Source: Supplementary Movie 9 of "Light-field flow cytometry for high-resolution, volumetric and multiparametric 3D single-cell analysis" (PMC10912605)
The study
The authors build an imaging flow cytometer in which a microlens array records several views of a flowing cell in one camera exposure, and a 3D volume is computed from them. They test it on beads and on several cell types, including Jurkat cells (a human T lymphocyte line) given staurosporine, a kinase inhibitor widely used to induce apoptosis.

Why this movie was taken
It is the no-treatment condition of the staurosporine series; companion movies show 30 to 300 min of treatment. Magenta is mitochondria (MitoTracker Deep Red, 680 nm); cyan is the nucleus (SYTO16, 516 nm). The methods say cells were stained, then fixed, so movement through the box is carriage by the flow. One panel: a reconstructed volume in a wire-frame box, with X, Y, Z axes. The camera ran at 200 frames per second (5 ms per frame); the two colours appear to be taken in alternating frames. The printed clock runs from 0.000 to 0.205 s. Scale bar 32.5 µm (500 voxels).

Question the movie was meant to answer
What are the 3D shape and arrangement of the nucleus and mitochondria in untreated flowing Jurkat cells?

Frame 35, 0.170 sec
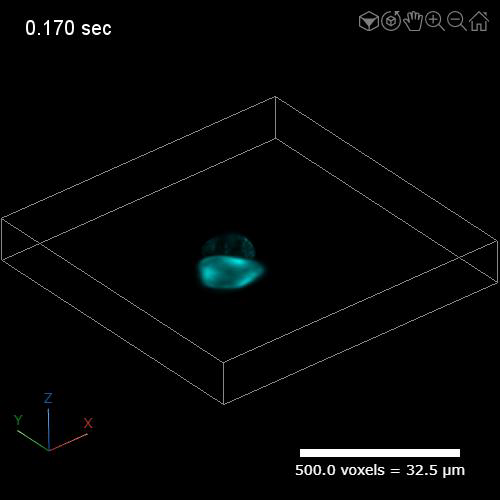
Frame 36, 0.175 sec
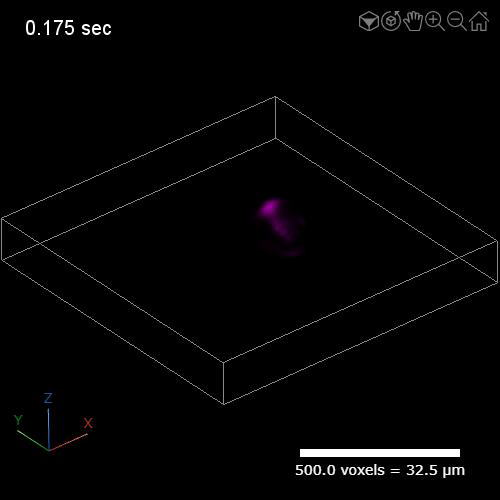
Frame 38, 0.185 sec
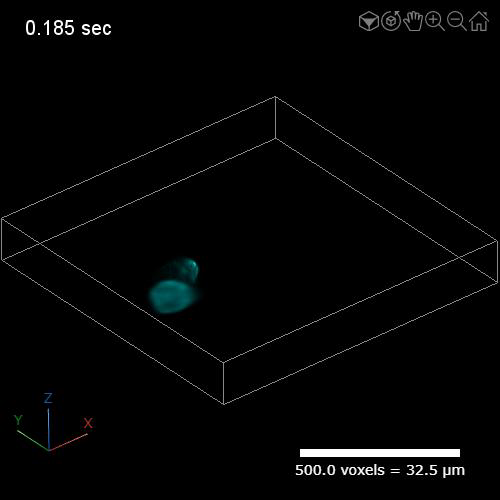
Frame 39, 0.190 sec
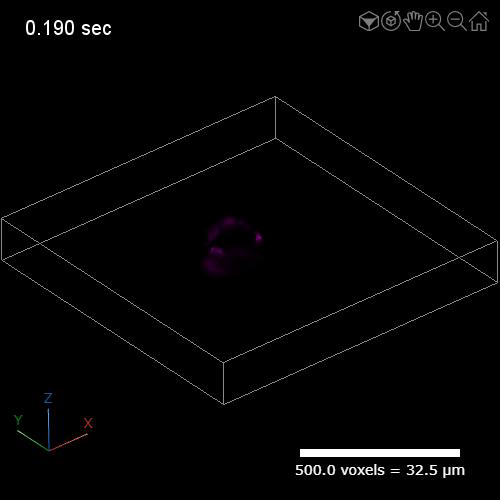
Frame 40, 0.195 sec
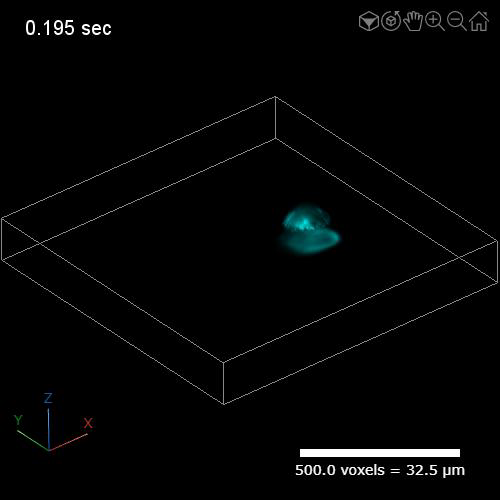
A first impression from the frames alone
Nuclei repeatedly split into a dim mottled dome above a smooth lens-shaped body, always in the same order. Seen: at least two tracks show a speckled dome above a smooth body, separated along a nearly flat line about 6 µm below the dome. At frames 35 and 40 the lower body tapers toward the same side. MitoTracker at frame 39 also has sharp foci above and haze below. The dome-to-body brightness ratio changes between frames 38 and 40, so this is not a ghost of fixed strength. Inference: freely rotating doublets or binucleate cells should not always stack along Z with the textured part on top. One large nucleus reconstructed differently on the two sides of a particular depth plane fits better than two nuclei, and may fit better than a simple echo. If so, nuclear number and volume would be miscounted in some untreated cells.

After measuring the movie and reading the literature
Stacked "double nuclei" probably a depth-limit artefact
Nuclei that look like a dome sitting on a smooth lens are probably single nuclei that stick out of the bottom of the thin depth range the computer reconstructs, so that out-of-range light is piled into a flat patch below them.

First, what could not be tested: the raw views of these cells are not supplied, the height of the dividing plane cannot be read from one slanted view, and I do not have the real point-spread function. The cause below is therefore inferred.

What is seen. A Jurkat cell normally has one large nucleus. At frames 35, 38 and 40 the nuclear dye shows a dome above a lens; frame 39 shows a similar mitochondrial stack. The first reader's description is too strong. The dome is dim at 35 (maximum 49 against 222), equal at 38 and brighter at 40 (224 against 126); mottling above smooth is clear only at 38.

How regular it is. I counted two-part bodies at least 5 um apart in four movies, adding frames 35 and 40 by hand. For nuclei, leaving out two pairs that are separate cells, the lower part is smoother in 8 of 10 and thins to the right in 8 of 10. For mitochondria it is 7 of 13 and 6 of 13, no better than chance. So 'always the same order' fails, and the mitochondria do not support it. In one 60-min frame two neighbouring bodies each have a patch below.

A likely cause. The channel is 30 um deep, the computed volume about 10 um. I simulated one textured 12-um ball seen by three lenses. At mid-volume it stays whole; 2-4 um lower it becomes a dome on a lens, and dome-to-floor brightness falls from 1.06 to 0.05 as it sinks to 5 um. The changing brightness ratio thus needs no second nucleus. The lens thins to the right in 28 of 32 runs, but only for the parallax sign I chose.

Against it. The simulated lower part is smoother in only 17 of 32 runs, so smoothness hardly discriminates. A simulated pair of balls also looks split. The model lacks the dark gap of frames 14 and 19 and predicts inverted stacks, which I did not notice in the main movie. I put truncation at about 80% for the nuclear stacks as a class.

What is known. Figure 5 shows 6-7-um-deep crops, reviewer Fig. R2 shows immobilised cells without obvious stacks, and the authors concede that their ~6-um depth may miss parts of thick cells. DiLFM, the nearest paper opened, reports a sphere leaving a ghost at another depth; a later paper says this cytometer needs more lenses to capture whole cells. Only the dome-on-plate look is new, and it is an ordinary artefact. Whether published counts were affected is untested.

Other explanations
1. Two real nuclei or two cells stacked: ~8% for the class. FOR: frame 30 and 30-min frame 35 truly hold two separated bodies; a simulated pair (7 um over 9 um) also yields a dome and a tapered lens, so appearance alone cannot exclude it. AGAINST: nuclear order 8 of 10; one event of two neighbours each with its own plate.
2. Echo or PSF mismatch, or light from another object below: ~10%; may explain the faint gapped patches at frames 9, 14, 19. FOR: gap near box height; ghosts across depth are known; the real PSF looks asymmetric with depth by eye in Fig. 1d. AGAINST a fixed-strength echo: lower/upper light ratio 0.05 (frame 14) to 12.9 (frame 35).
3. Apoptotic fragmentation: <2%. AGAINST: present untreated, n=5, and n=1 at 300 min by the same rule.
4. Rendering or compression: <1%. The structures span tens of pixels, but compression does affect the texture measure.

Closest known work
PMC10912605 (opened, source): states the depth limit and depth-dependent quality; no split nuclei described.
PMC8316327 DiLFM (opened): nearest in mechanism. A sphere at z=-70 um leaves a smear ghost at z=+50 um after light-field reconstruction. Same: false structure at another depth. Differs: conventional light field, grid patterns, no volume-edge plate.
PMC13351718 patch deconvolution (opened): says this cytometer has a 4-um depth of field and whole cells need more microlenses. Same limit; no split nuclei in the passages read.
PMC10716377 F-VCD (opened): excessive axial artefacts in Fourier light-field deconvolution; other cause, adherent cells.
PMC9558295 (opened): out-of-focus background in FLFM.
PMC8568963 (abstract only): missing-cone ringing.
Left as new: only the specific dome-on-plate appearance of nuclei in this dataset; the kind of artefact is known.

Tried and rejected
My earlier claim that order and taper hold in both dyes: rejected by the count (mitochondria 7/13 and 6/13). Smoothness as proof of truncation: rejected (simulation 17/32). Absolute Z from box edges: too loose, and the a check fit for the 30-min movie was wrong. Skewness as taper measure: uninformative. First cone-PSF simulation gave dome and plate but no taper. Index mismatch did not create the dark gap. First log-scale gallery was mis-centred. The automatic valley rule misses overlapping stacks (frames 35, 40, split by hand) and includes lobed mitochondria.

